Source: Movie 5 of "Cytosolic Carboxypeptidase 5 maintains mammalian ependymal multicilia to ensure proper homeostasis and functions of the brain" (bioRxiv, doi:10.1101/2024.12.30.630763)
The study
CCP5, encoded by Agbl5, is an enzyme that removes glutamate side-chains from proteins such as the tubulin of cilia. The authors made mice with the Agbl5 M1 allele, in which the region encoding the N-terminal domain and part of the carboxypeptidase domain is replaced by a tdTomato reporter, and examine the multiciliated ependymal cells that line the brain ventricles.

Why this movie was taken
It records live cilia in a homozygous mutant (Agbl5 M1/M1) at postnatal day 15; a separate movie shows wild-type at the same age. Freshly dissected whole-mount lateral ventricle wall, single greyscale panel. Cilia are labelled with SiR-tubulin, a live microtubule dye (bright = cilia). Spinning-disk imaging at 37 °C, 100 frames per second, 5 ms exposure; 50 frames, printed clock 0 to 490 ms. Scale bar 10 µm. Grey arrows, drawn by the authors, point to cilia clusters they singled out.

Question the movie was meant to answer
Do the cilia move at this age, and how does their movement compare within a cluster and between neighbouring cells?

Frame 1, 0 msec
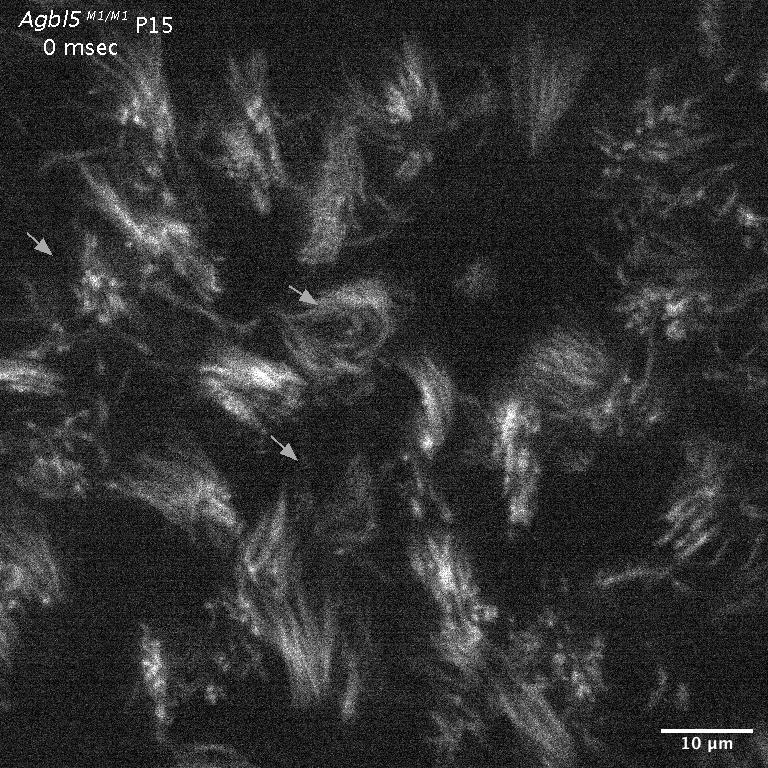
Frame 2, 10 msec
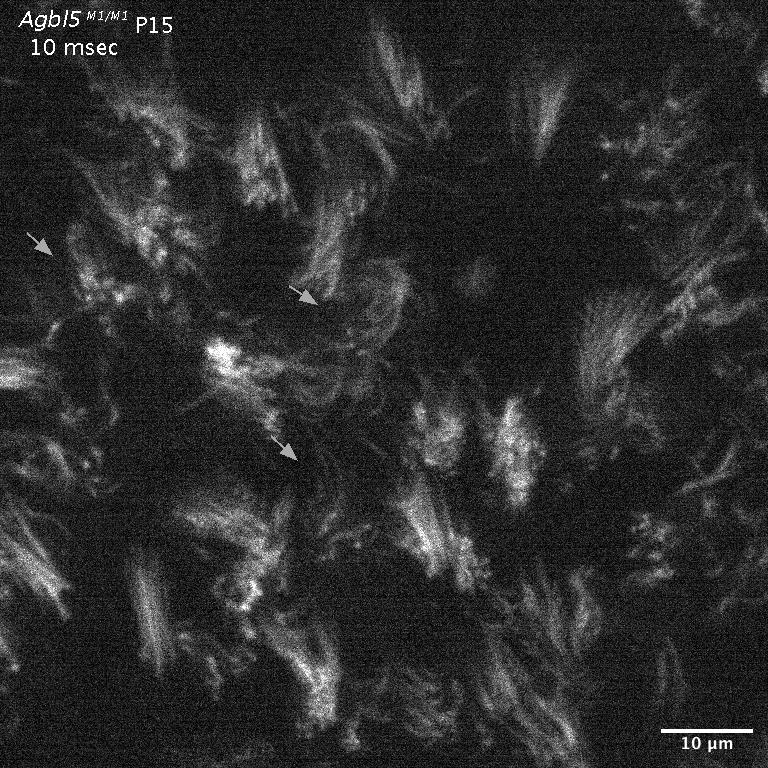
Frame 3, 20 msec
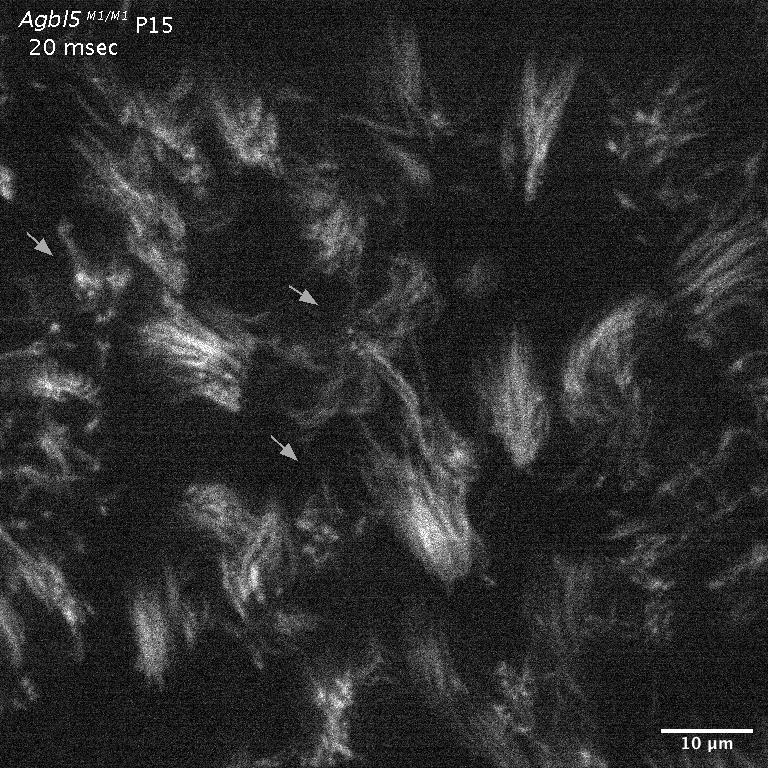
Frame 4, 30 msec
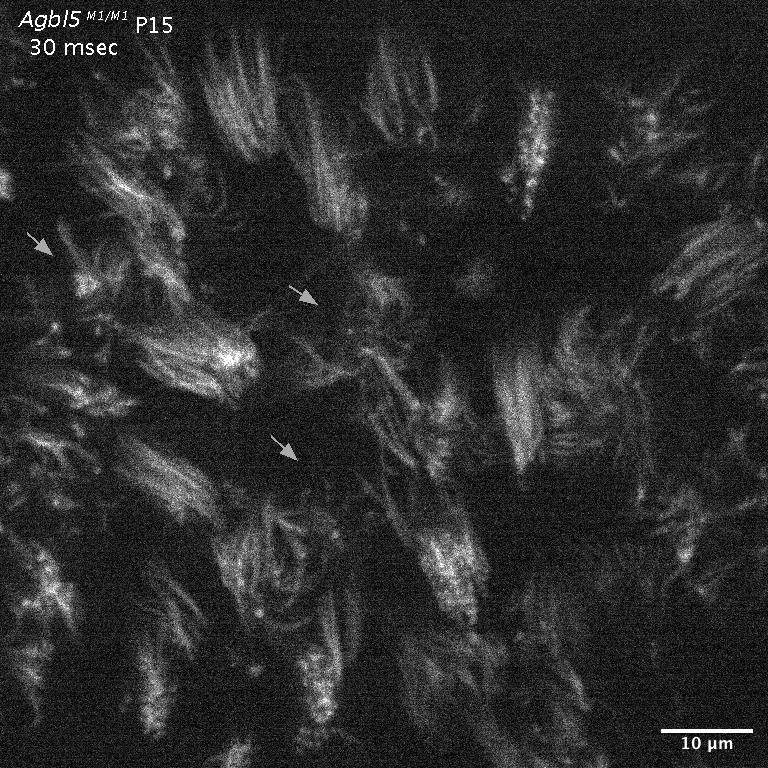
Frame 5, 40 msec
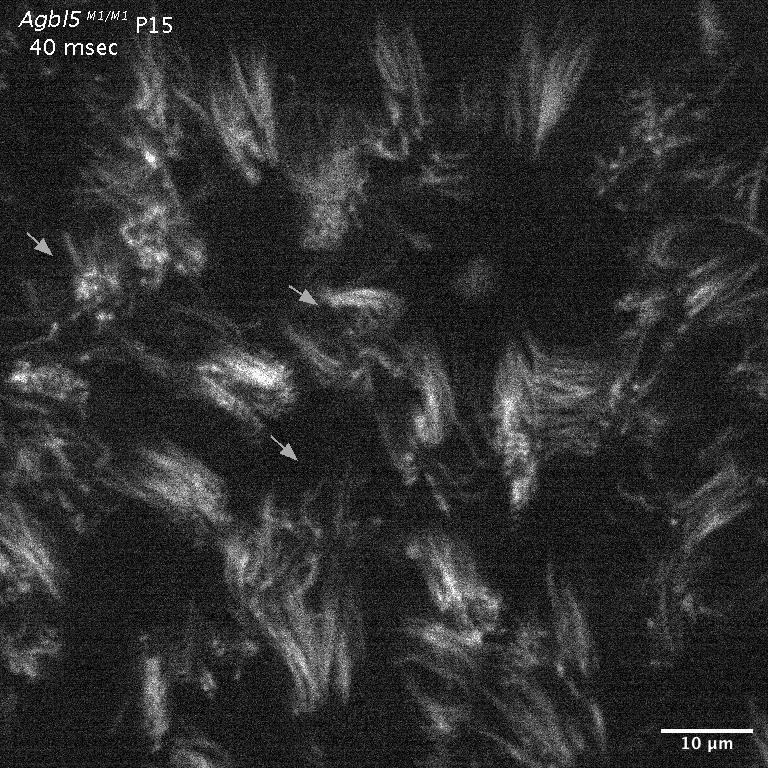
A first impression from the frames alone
Two rhythms around one centre: groups of cilia in one apparent whorl drift in and out of step. The frames show a cap and an opposing arm bending around a common centre. They close together early (frames 1, 6), alternately around frames 24-27, and together again around frames 33-43. Earlier measurements put the cap near 22 Hz and the arm near 19 Hz. That difference predicts a slip of one cycle in about a third of a second, close to the time between the two in-step episodes. Cilia within one cell are usually expected to synchronise through the fluid and the shared apical cytoskeleton. If this is one cell, CCP5 loss may coincide with a patch divided into independently timed subgroups, possibly with rotated basal bodies. If it is two or three cells, opposed strokes meeting here could stir fluid locally rather than move it along. The two rhythms are better supported than the single-cell reading.

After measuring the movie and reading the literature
Two beat rhythms slip at one ciliary whorl
At one site in one movie of a mouse brain lining without normal CCP5, two groups of cilia that look like a single whorl beat about 22 and 19 times per second and drift one full beat apart in half a second, but touching patches in normal mice can drift as much and the movie cannot show whether this whorl is one cell.

What cannot be decided comes first. The live movie carries only a microtubule dye, so no test here can say whether the whorl is one cell; fluid stirring and the role of CCP5 are also untested.

At the central arrow (one site, one movie) cilia form an apparent whorl: an upper cap that folds leftwards and a lower arm that swings between a cup and a downward sweep. The first reader said the parts keep different time, and they do. The cap beats at 21.85 Hz, the arm at about 18.8 Hz, with separate confidence ranges. Their phase difference grows steadily through about 1.2 cycles: in step at frames 1-11, opposed near frames 20-24, in step again about frames 36-41. Halves of the cap and of the arm slip by 0.37 and 0.14 cycle; among four other halved boxes two slip by 0.01-0.02 and two by 0.40 and 0.74. A whole-frame flicker near 25 Hz is present, but correcting it changes nothing. Four of 15 shifted arm boxes pick up the bright left bundle; the other 11 give 18.7-18.9 Hz. The opposed sweep is visual only: an automatic direction measure failed on the cap.

Detuned touching patches are not unique to this site. After flicker correction they make up 13 of 55 pairs in this movie, 4 of 65 in wild-type P15 and 23 of 116 in wild-type P45; eight chosen wild-type pairs slipped by 1.14-1.96 cycles. At matched age the mutant field has more, which weakens a purely ordinary reading, but there is one field per condition.

I favour two or three neighbouring misaligned cells (about 55%). The cap keeps time with the bundle to its right (net slip -0.06 cycle), not with the arm, and that bundle's shafts reach the centre. One cell with split basal-body groups remains at about 40%: roots look about 3 um apart, mutant basal bodies are unorganised or dispersed (Fig S3, Fig 4), and the authors treat the arrowed clusters as single cells.

The paper already reports opposing directions within a cell, apparently at this site in Fig 7C, and calls the beating asynchronous. Both rates lie inside the spread of Fig 7D. Disorganised beating within one bundle is known from ccdc57 mutant zebrafish (PMC10013924). What is left as new is the pair of frequencies and the measured slip, at one site. Junction and basal-foot staining there, with longer recordings, would settle it.

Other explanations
1. One cell with split or rotated basal-body groups: about 40%. For: compact whorl; unorganised basal bodies in the mutant (Fig S3 viewed); dispersed basal bodies in 30% of P45 mutant cells versus 7% in wild type (Fig 4F,L); Fig 7O,P readings suggest a patch about 6 um wide (inference); within-cluster asynchrony in Movie 3. Against: no boundary marker; the cap shares the rhythm of an adjoining bundle.
2. Artefact (noise, aliasing, lamp flicker, neighbour leakage) as source of the two rhythms: under 3%; shuffling, regression and flicker correction.
3. One rhythm with changing lag: about 2%; slip is monotonic and the arm lacks power at the cap rate.
4. Cap timing set by the right bundle through flow or contact: untested and compatible with 1 or the main reading; a 0.1 Hz match may be chance in a field centred near 21.5 Hz.
5. Local stirring: untested.
6. CCP5 loss as cause of more detuned neighbours: 13/55 versus 4/65 at P15 points that way, but wild-type P45 has 23/116 and there is one field per condition, so cannot tell.

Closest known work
Nearest: the source preprint itself (opened), same site, direction and asynchrony described; left as new is only the pair of frequencies and the measured slip.
PMC10013924 (passages read): zebrafish ccdc57 mutant ependyma, individual beating disorganised even within one bundle. Same kind of defect; no two-frequency slip in the passages read.
PMC9940908 (passages read): zebrafish nose, patchy frequency, local synchrony, cilia on one cell appear to share a frequency. Same: neighbouring patches at different rates. Differs: healthy, other species, no opposed sweeps at one centre.
PMC10924229 (passages read): mouse Kif6 mutant, misoriented basal feet, disturbed flow; no phase measure in the passages read.
PMC4204823 (not opened; abstract opening seen): Spag6-null, beat not synchronised in tracheal cells, disorganised arrays.

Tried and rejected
Left-bundle leakage as origin of the arm rhythm. Random fluctuation. Brightness flicker near 25 Hz: found in 3 of 4 movies tested, corrected, result unchanged; it explains the earlier 25.4 Hz signal of Movie 2, whose close pairs fall from 10 to 2. My first pair counts (16/60, 9/76, 26/141, 0/10) are replaced by corrected ones, which lower wild-type P15 to 4/65, so "wild type is just the same" is withdrawn for age-matched tissue. Automatic opposed-sweep search (R2>0.4, before flicker correction): 3 of 14 detuned pairs here, 0 of 3 wild-type P15, 5 of 21 wild-type P45; uninformative for this site because it misses the cap-arm case. Other two arrowed clusters as replicates: weak fits (R2 up to 0.50), many boxes at about 8-14 Hz, no stable pair of rhythms shown. Movie 3 frequency map: too slow. Assigning stationary dots to a cell: not possible.

